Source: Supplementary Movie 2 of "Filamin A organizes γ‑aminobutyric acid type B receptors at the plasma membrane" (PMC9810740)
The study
The authors use single-molecule microscopy, super-resolution imaging, FRET and binding assays in cell lines and mouse hippocampal neurons to study how the GABA-B receptor, a G protein-coupled receptor for the inhibitory neurotransmitter GABA, is organized at the cell surface.

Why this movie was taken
It is part of the basic description of single receptors in living Chinese hamster ovary (CHO) cells, transfected for only about 4 h so that individual receptors can be seen. Cells express SNAP-tagged GABA-B1 labelled with the dye SNAP-549 (magenta), untagged GABA-B2, and Lifeact-GFP, which labels actin fibers (green). No GABA treatment is mentioned. Imaging is by TIRF, which shows a thin layer at the cell surface; the receptor tracking is overlaid on a TIRF image of actin. Blue circles mark tracked particles and magenta lines their trajectories. Single panel. The printed clock runs from 0.1 to 6.7 s over 100 frames; the stated acquisition interval is 28 ms, so the movie may not play every acquired frame. Scale bar 500 nm.

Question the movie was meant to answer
How do individual receptors move at the cell surface, and how does their motion relate to the actin fibers, if at all?

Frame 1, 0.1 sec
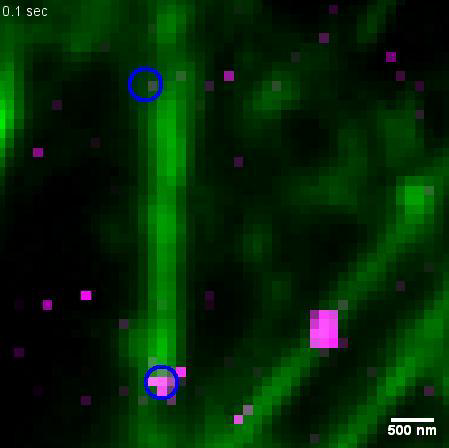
The GABA-B receptor is an obligate heterodimer. GABA-B1 binds GABA, while GABA-B2 couples to Gi/o proteins and masks the ER-retention signal of GABA-B1, so the tagged subunits that reach the surface should mostly be paired with the untagged GABA-B2. Each SNAP-549 spot therefore reports a receptor, or a small group of them, in the plasma membrane. Just beneath lies cortical actin, shown by Lifeact-GFP, which in other membranes can hinder diffusion as a fence or hold proteins through adaptors. The experiment asks whether receptors cross actin fibers freely, are confined between them, or stay with them.

At this moment the cell's basal cortex has one thick, straight actin bundle and two oblique ones, probably stress fibers, with dimmer, patchy actin between. Receptors are sparse, as expected after about 4 h of expression. One tracked receptor lies on the lower part of the straight bundle; a second tracked position, with very little signal, sits at its edge. The strongest receptor signal, not circled, lies on an oblique bundle and could be one molecule or several. Isolated single pixels are probably camera noise. This overlap suggests proximity to actin, but without trajectories it cannot separate attachment from chance passage, particularly since diffraction broadens both signals.

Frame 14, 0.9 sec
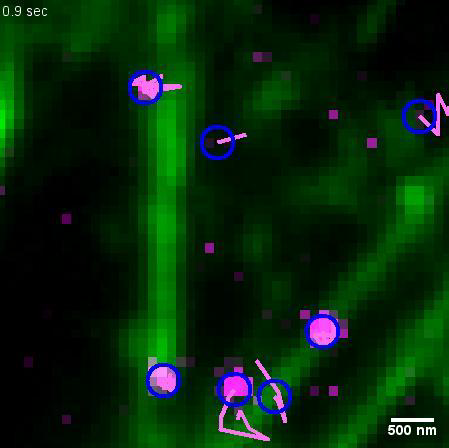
Over this interval the GABA-B receptors divide into nearly immobile and mobile behaviour. The receptor on the straight actin bundle and the brightest one on an oblique bundle, now tracked, stay within roughly 100–250 nm. Free diffusion should have carried them farther in 0.8 s, or in 0.4 s if each frame is one 28 ms acquisition, so something probably holds them: an actin-linked scaffold, a small cortical corral or a clathrin-coated pit. The movie cannot distinguish these.

A third track, at the edge of the straight bundle, keeps returning to one spot. A clear spot near 0.2 s suggests a real receptor, but otherwise the signal is faint, so its stillness is weak evidence for confinement; its brief excursion onto the bundle may be a linking error.

A receptor first detected on the lower oblique bundle moves off to the inner side, then slows there. Its track swings briefly to the far side of the bundle in steps of up to about 290 nm, but a faint spot stays on the inner side meanwhile, so crossing of actin is not shown. Several short tracks with barely any spot are unreliable. The actin pattern is unchanged, as expected if it is one reference image.

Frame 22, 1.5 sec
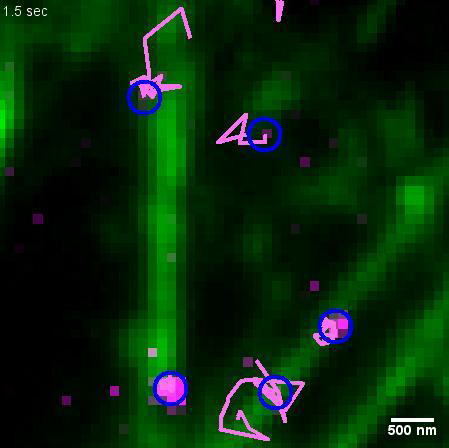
The two held receptors remain held, which strengthens the case for local confinement over chance slow diffusion. The one on the straight actin bundle shifts only about 100 nm, and the one on the oblique bundle drifts about 150 nm without leaving it. The latter's SNAP-549 signal is weaker by the end; dye blinking, partial bleaching or slight movement out of the TIRF layer could explain this, so it does not demonstrate internalization.

The mobile receptor pauses beside the oblique bundle until about 1.0 s, then its clear spot disappears. Its track continues across the bundle into a neighbouring track, but with little signal and uncertain identity. Bleaching, or faster motion that blurs the spot, is as plausible as a meeting of two receptors.

Another track appears to cross the straight bundle and join the site at its edge, again almost without signal. It is therefore weak evidence for either actin crossing or receptor association.

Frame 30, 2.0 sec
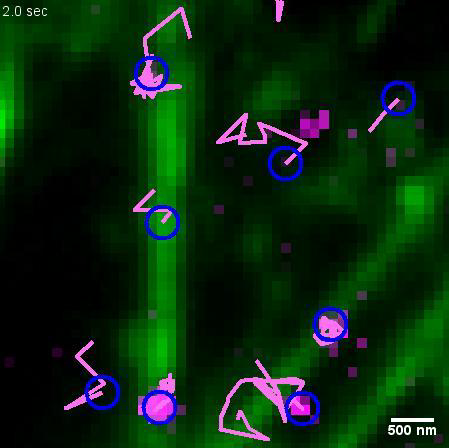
The receptor on the straight actin bundle now shows that its confinement is not permanent. Near 1.7–1.8 s it shifts roughly 230–330 nm diagonally, down and across the bundle's lower end, then settles again, and its strong SNAP-549 signal moves with it, leaving the old site empty. It may have escaped one small trap and entered another, although a brief release and rebinding would look the same. It still overlaps actin, but the step does not reveal a molecular attachment. The receptor on the oblique bundle remains confined.

Clear signal returns to the mobile receptor's track from about 1.7 s, ending between the two oblique bundles. If the identity is right, blinking or motion blur explains the earlier loss better than bleaching.

The straight-bundle edge track makes an excursion and returns with almost no signal, so it says little about confinement. New tracks beside and on this bundle have little signal, and the upper-central track misses a stronger uncircled spot nearby, so these are poor evidence for fast diffusion.

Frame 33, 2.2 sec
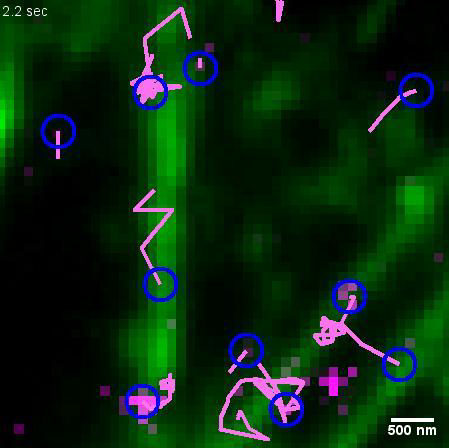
Both held receptors are moving again, so their confinement looks transient, with pauses separated by short displacements. The receptor on the oblique actin bundle leaves its small domain near 2.1 s and moves roughly 350 nm, largely along the bundle, its strong SNAP-549 signal moving with it before dimming. This could be escape from a trap followed by diffusion; one step cannot show guidance by actin. The receptor on the straight bundle drifts about 200 nm sideways to the bundle's edge, so it is not rigidly fixed to one filament.

The oblique-bundle track also splits, and a second branch heads toward the neighbouring bundle. If real, two co-localized receptors have separated, but the second branch carries almost no signal. A strong uncircled spot between the oblique bundles might be this partner or the mobile receptor, whose own circle has become faint, so identities here are uncertain.

The edge track beside the straight bundle jumps about its usual site with little signal, so continued confinement is not shown. The lower-left and upper-central tracks end, probably through lost detection.

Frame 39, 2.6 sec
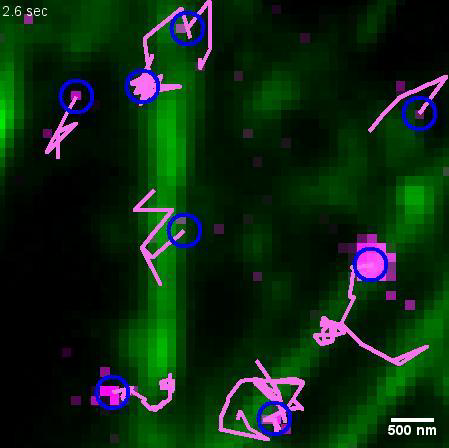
The two clearest GABA-B receptors now diverge. The one from the straight actin bundle moves roughly 350 nm outward in a back-and-forth path, its SNAP-549 signal moving with it, and ends beyond the bundle's edge where Lifeact is dim. Its earlier confinement was therefore not a lasting attachment to that bundle.

The receptor on the oblique bundle advances about 300 nm to the bundle's inner flank, steps back onto it near 2.5 s, then slows, still overlapping actin. Its signal strengthens several-fold even before that step, back to about the level it showed near 0.4 and 1.1 s. Dye recovery or a position closer to the coverslip therefore explains this better than a second labelled receptor arriving, and no merger is visible. The strong untracked spot between the oblique bundles disappears early.

The faint branch that seemed to split off soon ends, weakening the case for receptor separation. The straight-bundle edge track barely shifts, in small equal steps with no clear spot, as if the tracker bridged missed detections; this is not evidence for confinement. The mobile receptor's track now lingers beside the lower oblique bundle with flickering signal.

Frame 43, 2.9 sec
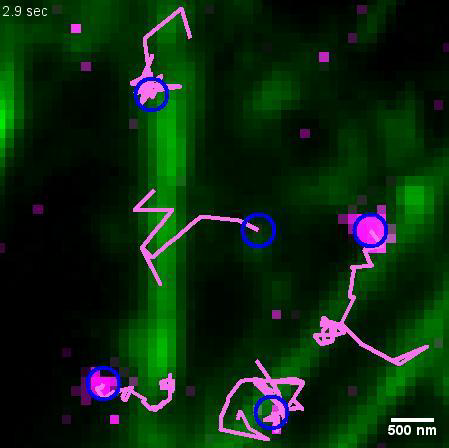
The GABA-B receptors keep switching between local motion and larger displacements, and this does not track neatly with actin. The receptor that left the straight bundle stays within about 150 nm where Lifeact is dim. Such local motion does not need a thick bundle beneath it, but 0.3 s is too short to separate a real hold, by fine cortical actin or a coated pit, from chance during free diffusion.

The oblique-bundle receptor's settling was brief: it moves about 400 nm in two bursts separated by a short pause, ending at the bundle's inner flank, next to the bright actin patch. This fits diffusion with brief stops better than tight binding to the bundle. Its SNAP-549 signal stays strong while it moves, so reduced motion blur now explains the earlier brightening less well.

The formerly mobile receptor lingers within roughly 200 nm beside the lower oblique bundle, with flickering signal. The straight-bundle edge track barely shifts and has no clear spot. Another track runs about 850 nm away from that bundle but is nearly empty, and three other faint tracks end, so none is good evidence for fast receptors.

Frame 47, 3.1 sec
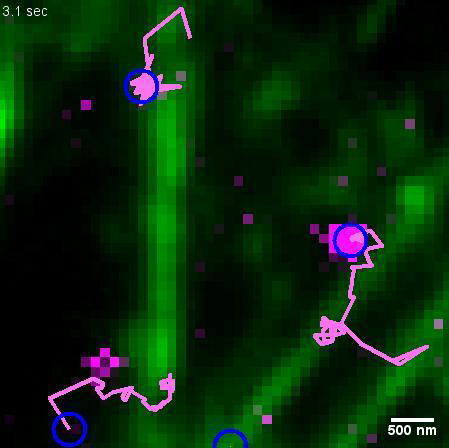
The two brightest GABA-B receptors both move through membrane with dim Lifeact, mostly over short distances, so local motion is not restricted to thick actin bundles. The oblique-bundle receptor moves about 200 nm inward, away from the bright actin patch, then shifts back and forth over 100–150 nm with its SNAP-549 signal still strong, ending nearly 400 nm inside the bundle's axis. A small trap is possible, but 0.2 s is too short to exclude ordinary diffusion.

Beyond the straight bundle, the track shoots away from about 3.0 s, but the strong spot does not follow. That receptor drifts only about 200–250 nm and dims, ending nearly 900 nm from its supposed tracked position. The fast run is therefore probably a linking error; a dim partner separating is possible but poorly supported.

The track beside the lower oblique bundle ends after lingering there, probably through bleaching, blinking or missed detection, and the long faint track between the bundles also ends. The straight-bundle edge track stays near its site, with too little signal to show that a receptor is confined there.

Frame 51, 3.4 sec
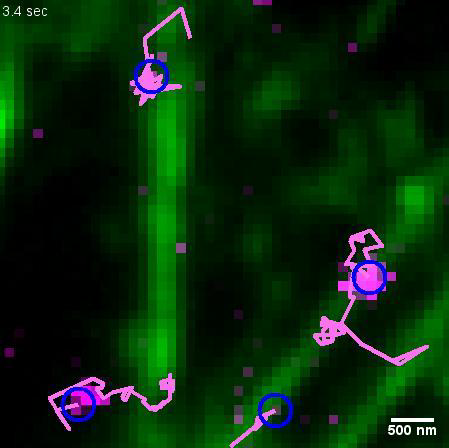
Both clear GABA-B receptors move farther again, so the latest local phases were not stable traps. The bright receptor inside the oblique actin bundle moves nearly 500 nm in steps of about 100–230 nm, outward and back onto the bundle itself, about half a micrometre along it from the place it left at 2.9 s. The "possible small trap" at 3.1 s was therefore brief, or simply diffusion. It can leave the bundle for dim-actin membrane and come back within about half a second, without evidence so far of capture by actin.

Beyond the straight bundle, the other receptor stays local and its SNAP-549 signal recovers, then it moves roughly 400–450 nm farther out, mostly after 3.3 s. It thus comes to within about 150 nm of the stray track, which had almost no signal until now. A linking error is still the better reading; this approach is not good evidence for two receptors reuniting.

The straight-bundle edge track stays near its site with little signal. A new track along the lower oblique bundle is too faint to support actin-guided motion.

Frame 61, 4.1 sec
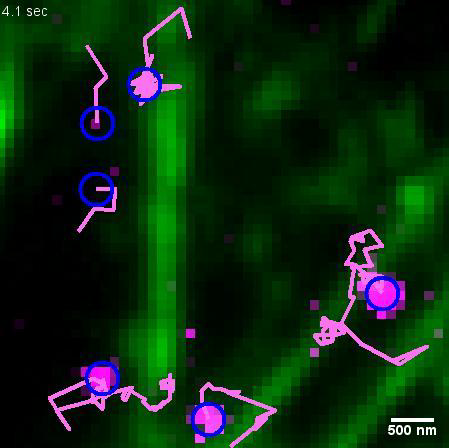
The GABA-B receptors now show local but not fixed motion. On the oblique bundle, the bright receptor moves back and forth across the bundle's axis for most of 0.7 s within roughly 350 nm, in steps of up to about 230 nm, and ends on the outer flank. This looks more like a loose corral than tight tethering to actin, though chance returns during free diffusion remain possible. Straddling the axis also shows that the bundle does not block it.

Beyond the straight bundle, the tracking circle again coincides with the strong SNAP-549 spot, supporting the earlier linking-error reading; that receptor stays within about 350 nm where Lifeact is dim.

The track along the lower oblique bundle now carries a clear receptor: from 3.5 s its signal strengthens as it wanders through dim actin between the bundles, and then it moves about 350 nm near the end. The two long steps that bring the track there, about 600 nm in total, are uncertain, since a reappearing dye or a different receptor could explain them.

The straight-bundle edge track stays near its site with little signal, and two new tracks beside that bundle are nearly empty.

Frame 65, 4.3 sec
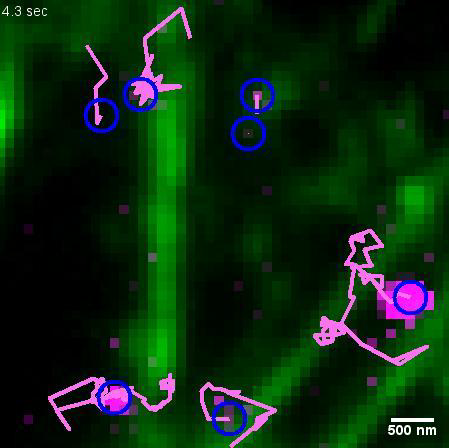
The bright GABA-B receptor is leaving the small region it explored until 4.1 s, so that region looks less like a stable corral and more like brief slowing or chance returns. It drifts about 330 nm outward, pausing briefly near 4.2 s, into dim actin between the two oblique bundles. It was nearly 400 nm inside the bundle's axis at 3.1 s and is now more than 500 nm outside it, with a strong signal throughout. It has thus crossed the bundle, as seen at this resolution, which argues against an absolute actin barrier. Its SNAP-549 signal broadens along the direction of travel at the end; movement during exposure probably explains this, though a second receptor is possible.

The receptor beyond the straight bundle moves back toward it, with one step of about 270 nm, and revisits membrane it crossed earlier. The receptor near the lower oblique bundle shifts roughly 240 nm while its signal fades almost completely, so blinking, bleaching or motion blur make its last positions uncertain.

The straight-bundle edge track stays local but faint. Two new tracks in the central dim region carry almost no signal.

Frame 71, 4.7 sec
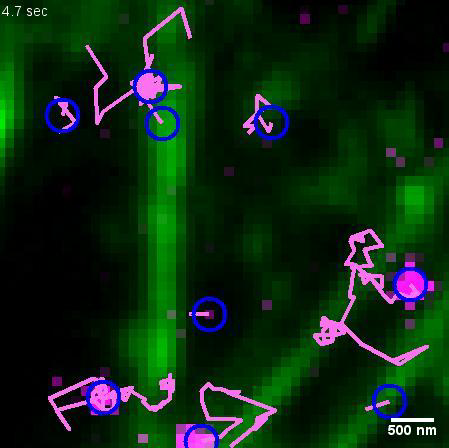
The two clearest GABA-B receptors return to slow, local motion after their earlier displacements, again without a thick actin bundle beneath them. The bright receptor between the oblique bundles stays within about 100 nm for roughly 0.3 s, then shifts about 120 nm. Its SNAP-549 spot becomes compact once it slows, which supports motion during exposure over a second receptor as the cause of the earlier broadening. The receptor outside the straight bundle also stays local, within about 150 nm, in dim Lifeact.

The receptor near the lower oblique bundle was not permanently bleached if its identity is right: strong signal returns from about 4.5 s as it moves roughly 500 nm away from the bundle's lower end through moderately labelled actin. Blinking or motion blur fits better, although it reaches the image edge, where its position is less reliable.

A faint track jumps over 500 nm into the straight-bundle edge site, from which another branch emerges in small equal steps that look like bridged missed detections, and two central tracks join. With almost no signal, these linkages are poor evidence for receptors associating or separating.

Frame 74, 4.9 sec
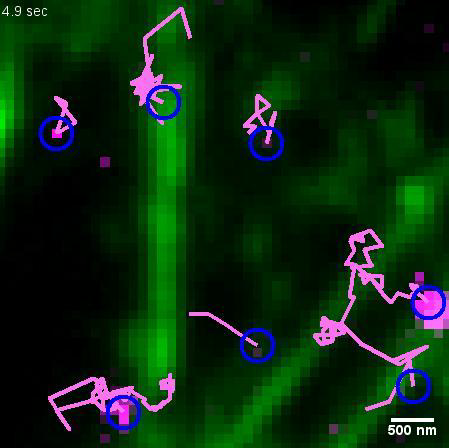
The two clearest GABA-B receptors end their local phases together. For most of the interval each stays within about 100 nm, then within one displayed frame both shift, the one between the oblique bundles by roughly 260 nm toward the outer bundle and the one beyond the straight bundle by about 310 nm back toward it. Steps this large in one frame, some 30–70 ms, are plausible for membrane-protein diffusion, so these were again pauses, not lasting attachment. But the two shifts are similar in direction and size, and if actin is a single reference image it would not reveal a small sample movement. A shared jolt is therefore possible, and this step alone is weak evidence for release.

The receptor near the lower oblique bundle disappears at the image edge, probably by moving out of view.

At the straight-bundle edge, the split branch runs along the bundle and vanishes, while the remaining track moves onto the bundle. With almost no SNAP-549 signal, neither shows separation or actin guidance.

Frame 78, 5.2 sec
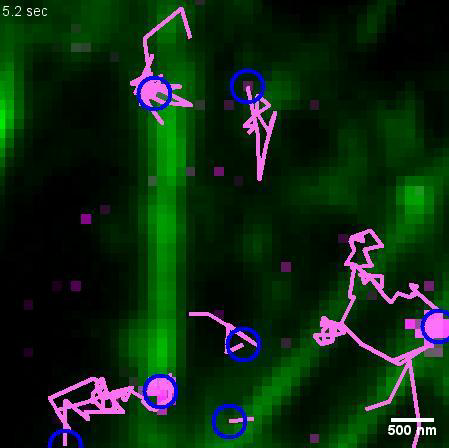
Both clear GABA-B receptors now arrive on actin bundles. The one that had left the straight bundle returns, so leaving and re-entering both look possible. Within about 0.2 s it travels roughly 450–500 nm back to the bundle's lower end, coming within about 100–150 nm of where it started. Its SNAP-549 signal weakens as it sets off and recovers near the bundle as its steps shorten, as expected from motion blur. This could be recapture at a favoured site, but chance return by diffusion is equally possible; one brief arrival cannot show binding to actin.

The other bright receptor steps about 170 nm onto the outer oblique bundle by 5.0 s, having crossed the dim gap between the two oblique bundles, then shifts about 160 nm, mostly along the bundle. It sits at the image edge, so its exact position is less reliable. Because the two now move in different directions, a shared sample movement does not explain this interval.

A branch splitting from the returning receptor is nearly empty, so a linking error again fits better than dissociation. The edge track's brief excursion across the bundle carries only a faint pixel, making it weak evidence for crossing.

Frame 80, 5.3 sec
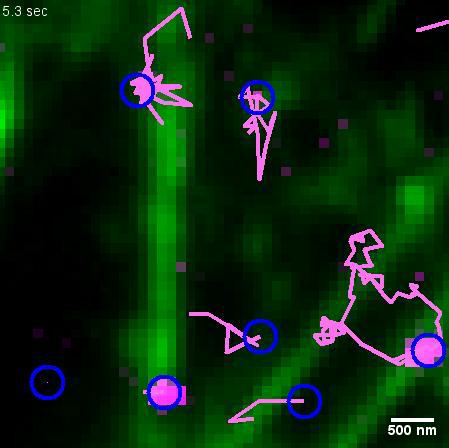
The two clearest GABA-B receptors diverge again, one pausing and the other diffusing. The receptor that returned to the straight actin bundle stays within about 50 nm, its SNAP-549 signal strong and compact. This brief hold fits recapture slightly better than passing through, but about 0.15 s on the bundle cannot separate binding from a chance slow phase. Its long trail disappears while the spot stays put, so the track was cut and restarted; this is not a new receptor.

The other receptor moves roughly 300 nm along the outer oblique bundle in two similar steps, straying to the bundle's outer side and back. It therefore overlaps this bundle while still moving fast, so contact with actin does not by itself stop it. Its signal broadens sideways, probably from motion during exposure, although a second receptor is not excluded.

The branch that split from the returning receptor ends, supporting the linking-error reading. The straight-bundle edge track slips back off the bundle but stays local and faint. A nearly empty track that jumps over 500 nm near the lower oblique bundle is not good evidence for fast crossing.

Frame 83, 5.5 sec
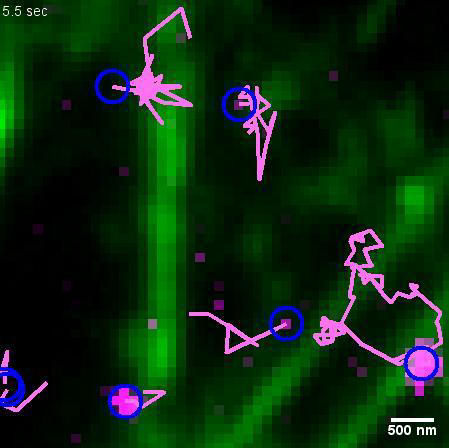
The GABA-B receptor on the straight actin bundle leaves again, so its hold there was brief and the hint of recapture at 5.3 s is weakened. It moves roughly 450 nm outward into dim Lifeact, first by about 300 nm and then in steps of about 100 nm, with a clear SNAP-549 signal throughout. This fits diffusion with short pauses better than stable attachment to that bundle, although a weak actin-linked interaction lasting a fraction of a second remains possible.

The other bright receptor moves in shorter steps along the outer oblique bundle, shifting about 170 nm in total while still overlapping it. It has travelled some 600 nm along the bundle since arriving near 5.0 s, which a rigid tether would not allow. Sliding with the bundle and chance diffusion beside it cannot be told apart.

The straight-bundle edge track drifts nearly 300 nm outward in equal, straight steps with almost no signal. This looks like the tracker bridging missed detections, so escape from confinement is unproven. Tracks converging at the left image edge are also nearly empty and do not show receptors associating.

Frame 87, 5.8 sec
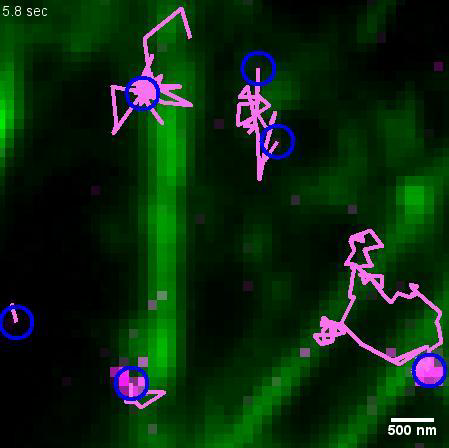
The two clearest GABA-B receptors both move locally, one overlapping actin and the other beside it. The receptor on the outer oblique bundle shifts back and forth within about 200 nm in single steps of roughly 100–170 nm, ending on the bundle's outer flank with a strong SNAP-549 signal. It has overlapped this bundle for about 0.8 s, yet over that time it has moved nearly 700 nm, mostly along it. That is the spread of ordinary diffusion, so lingering near the bundle does not yet show a hold. Loose retention that allows sliding remains possible.

The receptor that left the straight bundle stops travelling outward and drifts about 200 nm along its dim flank. Its signal ends weaker and patchier; movement during exposure, partial bleaching or blinking are possible.

The straight-bundle edge track loops back to its usual site after an excursion of about 0.5 µm. The nearly empty loop is probably a linking error and shows neither escape nor confinement. The upper-central track's split also lacks signal, so it is poor evidence for receptor separation.

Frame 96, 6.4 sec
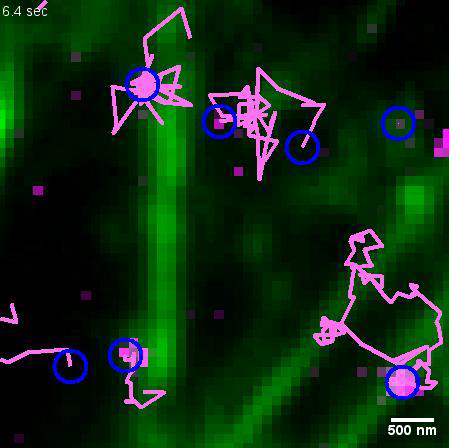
The two clearest GABA-B receptors again alternate short pauses with displacements, both close to actin. The receptor at the outer oblique bundle works along its outer flank, up to about 400 nm from the axis, until about 6.1 s, shifts roughly 400 nm back onto the bundle, then pauses within about 100 nm. It has stayed within about 0.5 µm of this bundle for about 1.4 s, but has moved some 900 nm along it. A weak or repeated interaction with cortical actin is possible, but this range argues against a rigid tether, and ordinary diffusion fits as well. The bundle also runs close to the image edge, so wandering farther out would not be seen.

The receptor flanking the straight bundle barely moves until 6.0 s, then shifts about 300 nm along that flank and becomes local again. Its signal weakens near 6.0–6.1 s and largely recovers, so blinking or motion blur explains the fading better than bleaching.

The straight-bundle edge track makes another nearly empty excursion and returns. Strong signal newly appears at the right image edge, probably a receptor entering view, but the nearby new track misses it.

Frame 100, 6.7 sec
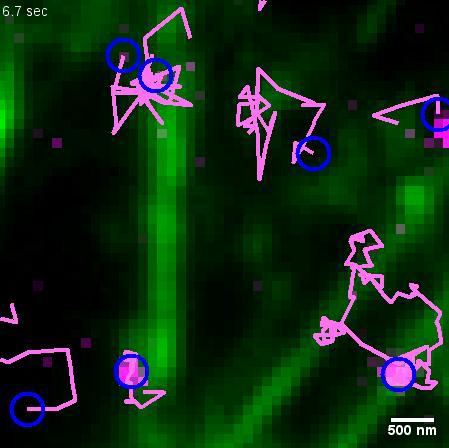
As the movie ends, the two clearest GABA-B receptors are in local phases close to actin. The receptor on the outer oblique bundle stays within about 100 nm with strong SNAP-549 signal. This pause, about 0.5 s including its start before 6.4 s, is among the tightest in its later track, and could be a weak cortical interaction. Its release is not seen, and a similar pause between the bundles near 4.5 s had no thick actin beneath it. Its 1.7 s near this bundle includes long slides, so the whole stay is not one hold. The receptor flanking the straight bundle wanders within about 250 nm in steps near 80–130 nm, its signal dipping near 6.5 s and partly recovering, so it is not fixed.

The receptor at the right image edge fades and returns at the same place, through blinking or by crossing the edge of view. Its track approaches only at the end after several empty steps. The straight-bundle edge track splits without matching signal, which is poor evidence for separation.

Overall, the clear receptors alternate pauses with diffusion and sometimes cross or leave bundles. Actin may restrict them transiently, but they also pause in dim-actin membrane, and these few tracks cannot establish binding.

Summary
GABA-B receptors diffuse in the plasma membrane above cortical actin, which confines other membrane proteins transiently behind permeable fences (Kv channels, PMC5500227). Here, SNAP-549-labelled GABA-B1, presumably paired with untagged GABA-B2, alternates between local phases and displacements of about 100–500 nm.

One receptor stays on the lower straight bundle until about 2.2 s, with a short hop near 1.8 s. It reaches dim-actin membrane by 2.6 s, wanders there, returns at 5.2–5.3 s, leaves again by 5.5 s and ends on the bundle's flank.

Another stays confined on an oblique bundle until about 2.1 s. It goes nearly 400 nm inside that bundle by 3.1 s, is back on it at 3.4 s and has crossed it by 4.3 s. It reaches the outer bundle near 5.0 s, moves up to about 900 nm along it and remains nearby until 6.7 s. A third, intermittently visible receptor wanders near the lower oblique bundle and is lost at the image edge by 4.9 s.

The Lifeact pattern does not change, consistent with one reference image, so actin dynamics cannot be assessed. Many other tracks lack a clear spot. Times follow the printed clock, whose steps of about 67 ms are not a multiple of the stated 28 ms; if every acquired frame is shown, all durations are about 2.4 times shorter.

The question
The movie answers this partly. It shows clearly that receptor motion is heterogeneous, and one receptor can switch mode. The first holds are the firm evidence: for 1.6–2 s the two clearest receptors spread only about 70 and 110 nm (root-mean-square) around their mean positions, far less than a random walk at their later mobility would give. Most later pauses (2.9, 4.7 s) are short enough that diffusion alone could produce them.

The relation to actin is suggestive only. Both long holds begin on bundles, as cortical interactions would predict. However, receptors also pause where Lifeact is dim (4.5–4.7 s), leave bundles (2.6, 5.5 s) and cross one (3.1–4.3 s). The 1.7 s stay near the outer bundle is mostly diffusion-like movement along it, and the nearby image edge hides wider excursions. Bundles are therefore neither absolute barriers nor places where receptors always stop. A few tracks, diffraction-limited overlap and no actin perturbation leave attachment unproven.

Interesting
1. The straight-bundle receptor returns at 5.2–5.3 s to within about 100–150 nm of its starting site. This could mark a membrane hot spot, such as a scaffold or coated pit. Confidence is low, since diffusion also produces returns and the stay is about 0.2 s. Mapping many trajectories against simulated random walks, with a clathrin marker, would test it.

2. Both clearest receptors start held on bundles and later move about freely, even over bundles. A hold that needs an adaptor as well as actin could explain why overlap alone does not stop them; coated pits or lipid domains are alternatives. I am fairly sure of the change in mobility, but not of the cause. Tracking with super-resolved actin and an adaptor or clathrin marker, before and after latrunculin, would test it.

3. The oblique-bundle receptor brightens by 2.4–2.6 s and then usually stays strong. Tetramers of GABA-B heterodimers have been reported at rest (PMC8807474), so a second labelled receptor is conceivable. But the spot was about as bright near 0.4 and 1.1 s and no merger is visible, so recovery of dye or focus is likelier. Confidence in a partner is very low. Two-colour SNAP labelling and photobleaching step counts would test it.

